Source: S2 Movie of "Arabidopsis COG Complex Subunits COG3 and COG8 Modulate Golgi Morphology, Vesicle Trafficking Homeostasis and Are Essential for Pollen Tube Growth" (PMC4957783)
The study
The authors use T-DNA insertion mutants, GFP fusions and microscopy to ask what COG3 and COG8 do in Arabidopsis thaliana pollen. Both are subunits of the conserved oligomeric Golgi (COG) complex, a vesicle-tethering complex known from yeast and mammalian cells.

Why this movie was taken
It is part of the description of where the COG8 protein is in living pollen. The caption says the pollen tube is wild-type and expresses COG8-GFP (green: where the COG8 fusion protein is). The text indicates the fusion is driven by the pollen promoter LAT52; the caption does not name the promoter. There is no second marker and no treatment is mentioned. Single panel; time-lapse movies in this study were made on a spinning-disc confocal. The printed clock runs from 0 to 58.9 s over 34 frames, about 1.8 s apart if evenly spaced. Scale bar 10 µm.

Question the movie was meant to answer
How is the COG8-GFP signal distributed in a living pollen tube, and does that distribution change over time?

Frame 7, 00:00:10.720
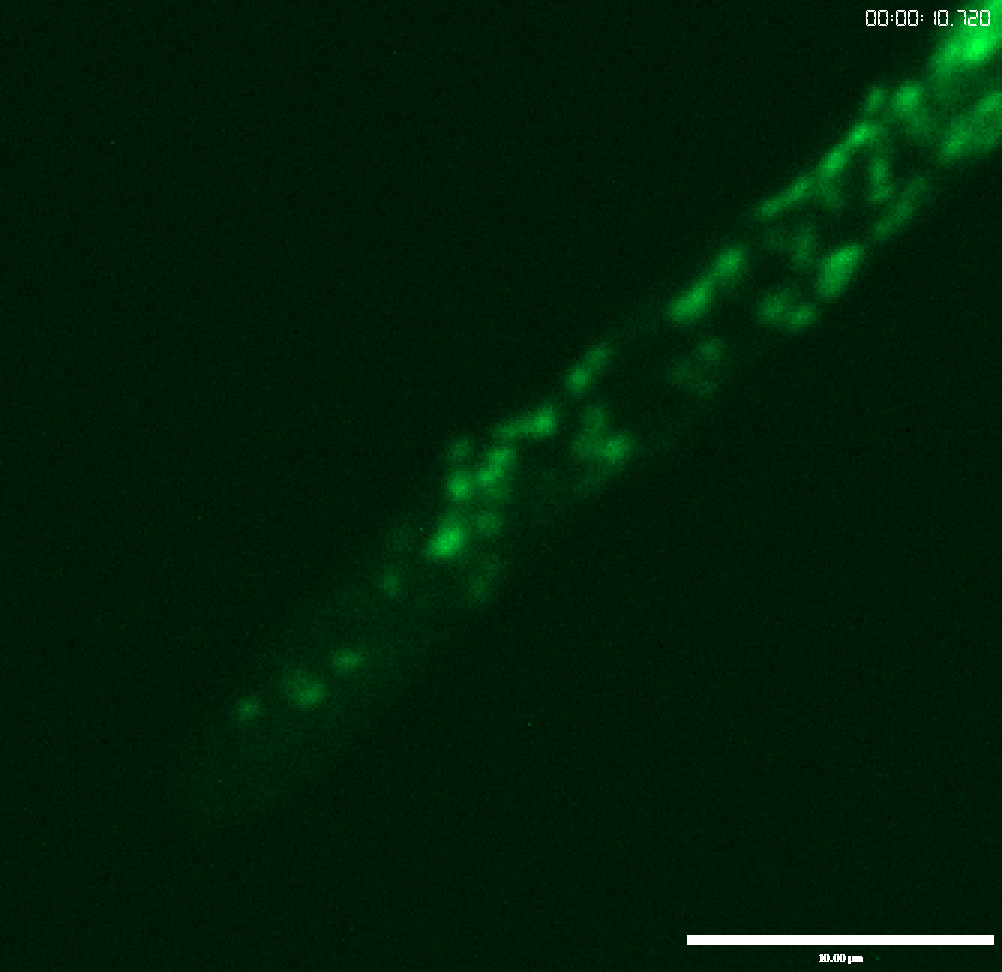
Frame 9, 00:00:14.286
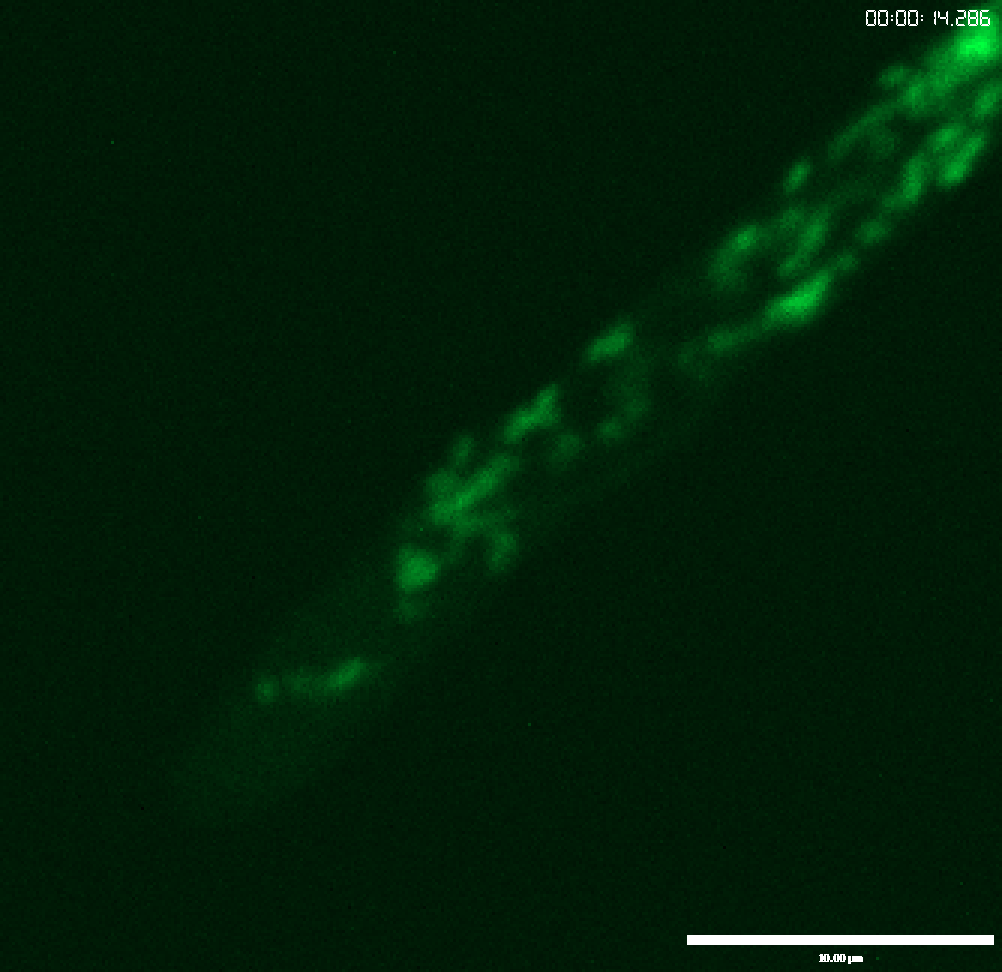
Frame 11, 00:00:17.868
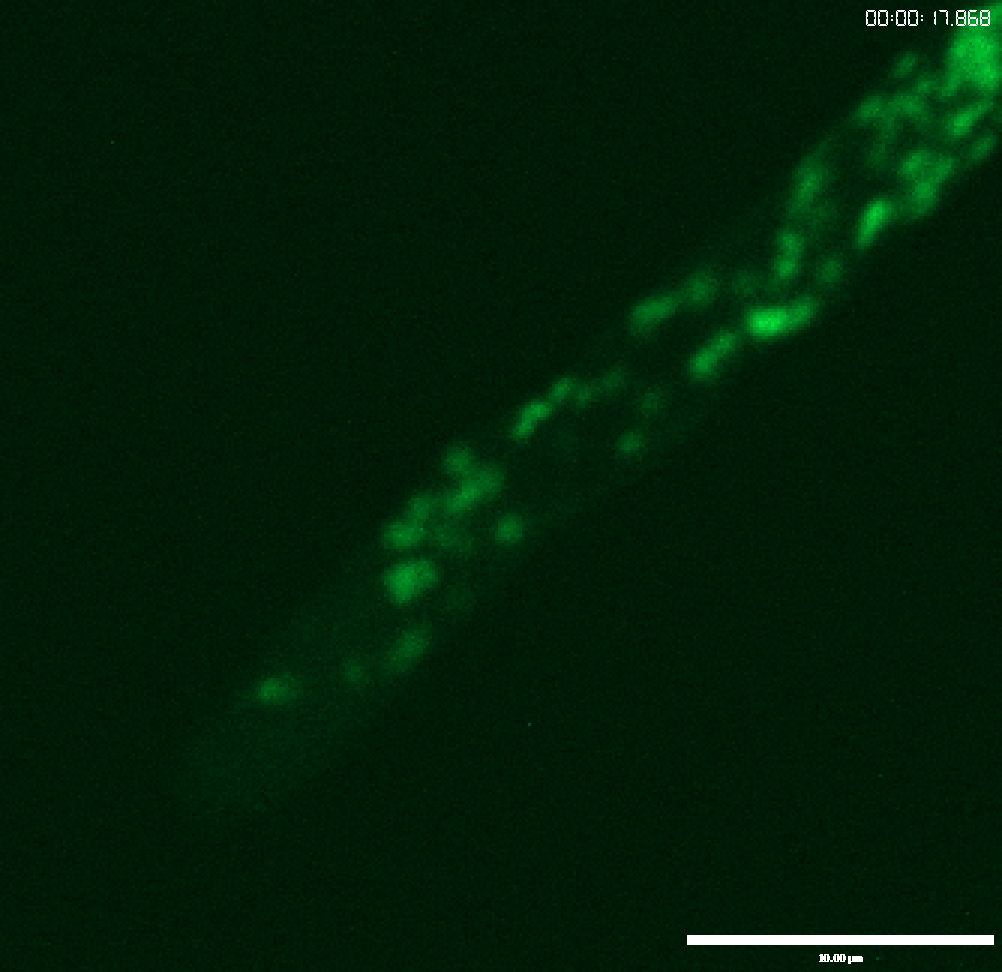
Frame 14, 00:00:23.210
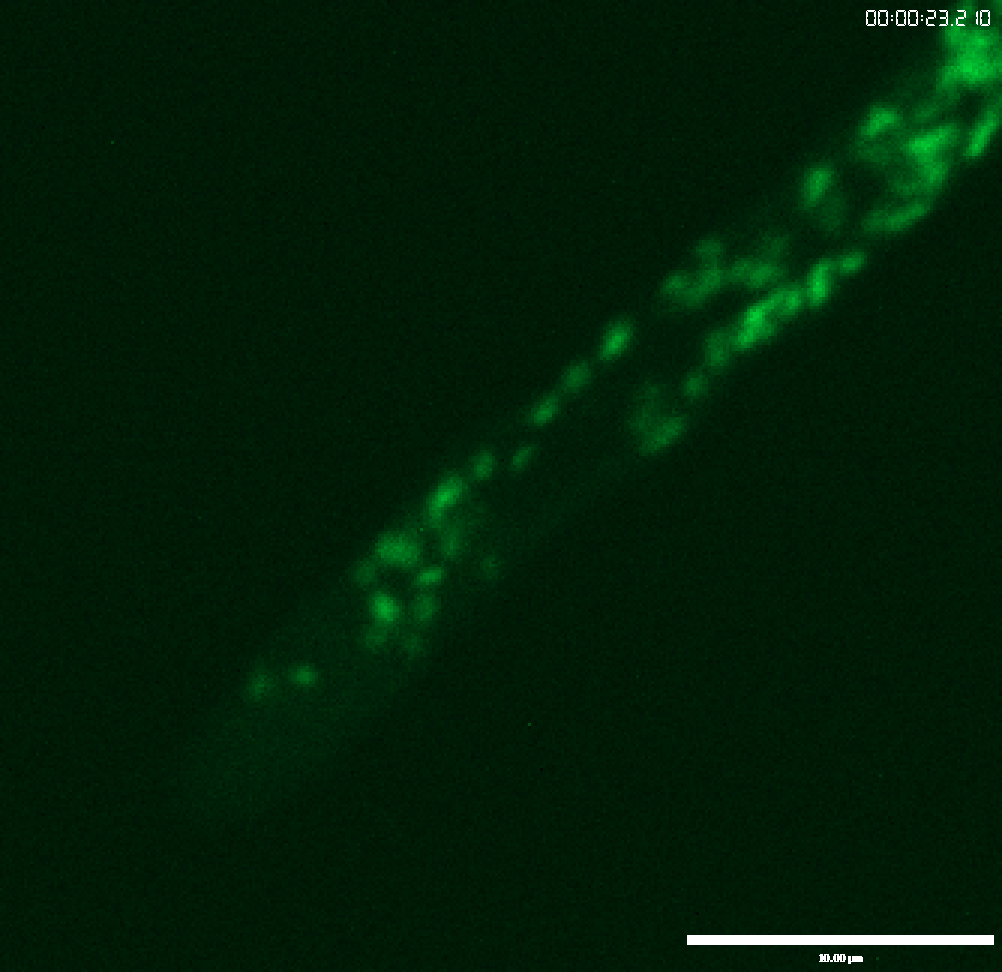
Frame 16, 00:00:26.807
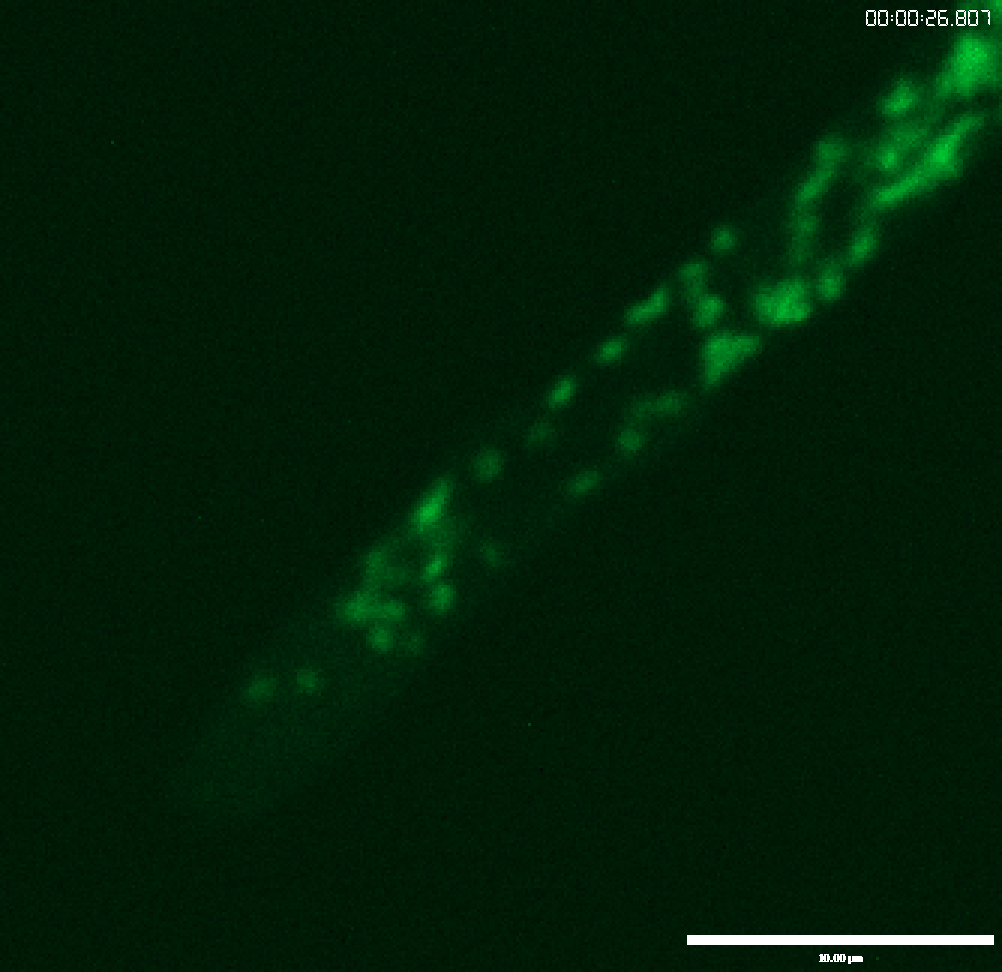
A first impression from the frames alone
Subapical COG8 bodies drift toward the tip on the flank where shank bodies run away from it. Seen: the cluster front advances at roughly 0.2 µm/s while carriers on the same flank farther back run rearward until about 27 s. A sparse stretch opens between them. On the opposite flank of the subapex, some apical bodies withdraw while shank bodies come forward. A single reverse fountain does not predict a sign change along one flank. Inference: there may be two circulation cells, or two actin arrays of opposite polarity meeting about 13-18 µm behind the tip. A tilted or helical stream leaving the plane could give the same picture.

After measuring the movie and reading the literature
Opposed Golgi circulations in one pollen tube
In one wild-type pollen tube whose tip did not measurably advance, for about the first 27 seconds Golgi bodies near the tip circled one way in the imaged plane while those a few micrometres behind circled the other way; what drives this was not tested.

First, the limits. No 3D, actin, myosin or tracer data exist, so the cause is untested. The full pattern is in 1 of 2 tubes and for about 27 s.

The paper presents this movie as reverse-fountain streaming: forward at the cortex, back through the core. Such a flow should look alike on both flanks of an optical section. Here it does not. On the upper-left flank, bodies 8-13 µm behind the tip moved tipward in 14 of the first 15 frame pairs, while those at 17-24 µm moved rearward in 15 of 15. The lower-right flank is the mirror image: rearward in 15 of 15, tipward in 11 of 15. Over the movie, the upper-left diverges in 32 of 33 pairs and the lower-right converges in 27; 414 shuffled versions reached at most 23 and 22. All four signs coincide in 14 of 33 pairs, shuffled maximum 7, and other lane choices agree. Kymographs and optical flow show the same. Drift is excluded. The first reader's observation is confirmed.

The pattern fades: all four signs hold in 10 of 15 pairs, then 4 of 14, then the front reversal disappears. After about 43 s midline bodies run rearward through the interface.

A tilted cut through a symmetric fountain cannot give opposite signs on opposite flanks. Two readings survive: two counter-rotating circulations in series, or one twisted stream whose lanes swap sides near 15 µm. One apparent U-turn on the lower-right favours the first, but identity in the crowd is uncertain. A flow-advection test found no crossings, yet missed one visible late, so it decides nothing. Opposed actin polarity remains inference.

The tip did not measurably advance in 59 s, against about 2.6 µm/min for the paper's wild-type tubes; the tube was probably paused, but whether that causes the pattern is unknown. The sparse stretch also loses diffuse haze, so an unlabelled body probably fills it; the reversal came earlier.

The COG3 tube shares the front circulation and upper-left divergence (17 of 19; shuffled maximum 15), but its lower-right shank lane is not consistently tipward (10 of 19) and all four signs hold in only 5 of 19. It is a partial repeat.

Nearest known work is circular actin bundles for U-turns in root hairs. What is left as new is a second, opposed loop behind the first. I did not find it in open papers. Fast volumes with an actin marker, in growing and paused tubes, would decide.

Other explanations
1. One continuous twisted or helical stream whose forward and return lanes swap sides near 15 µm (0.33). For: same four signs in projection. Against: one apparent U-turn and no long tipward trace across 15 µm before about 40 s in the whole-width kymograph. Not excluded; needs 3D.

2. Bodies steered around an unlabelled central body (0.1 as sole cause, plausible contributor). For: the void lies at the interface; PMC11211427 links nucleus motion to nearby streaming. Against: the sign change precedes the clear void, and that paper puts the nucleus about 42 µm from the tip.

3. Axisymmetric reverse fountain cut by a tilted section (0.04). It can change sign along a flank, but both flanks should then behave alike; here they are opposite.

4. Drift, growth, tracking or focus artefact (0.03). Against: stable tip and walls, shift control, 414 shuffles, two methods.

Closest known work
Nearest: PMC3953408 (opened at passages). Circular F-actin bundles in the Arabidopsis root-hair subapex serve as U-turn tracks for mitochondria; its authors cite circular bundles in lily pollen tubes. Same: a closed turning loop near the subapex. Left as new here: a second loop of opposite sense behind it, seen as a sign change on each flank, for Golgi bodies in one pollen tube.

PMC7744591 (opened at passages): cortex forward, core back; large endosomes reverse at the subapex; subapical fringe polarity disputed, and its coordination with shank bundles 'remains to be resolved'. No second circulation.

PMC6321563 (opened at passages): most large organelles stop and reverse near the actin fringe. No sign change along one flank.

PMC11211427 (opened at passages): vegetative nucleus moves with surrounding streaming. No opposed loops in passages read.

PMC5391374 (opened at passages): typical reverse fountain in wild-type petunia tubes; clear zone lost in abnormal ones.

PMC10346980 (opened at passages): lipid droplet motility; passages returned do not describe this.

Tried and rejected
- Spot linking: 46 tracks of 6 or more frames in a crowded field, few per zone, some doubtful links; not used as evidence.
- Threshold cluster front failed.
- Optical-flow advection found no crossings, but missed a crossing visible late, so it does not count as a negative.
- A first run of the shuffle test crashed on a code error after reproducing the real counts; rerun in a check.
- Central void as the cause: weakened, the sign change comes first.
- Sealed loops: rejected, bodies cross rearward late.
- Full repeat in the COG3 tube: not supported, 5/19 at best.
- COG3 tip growth: not measurable, tip dim.
- Ten literature searches reach only openly licensed titles and abstracts; older streaming literature may describe this.

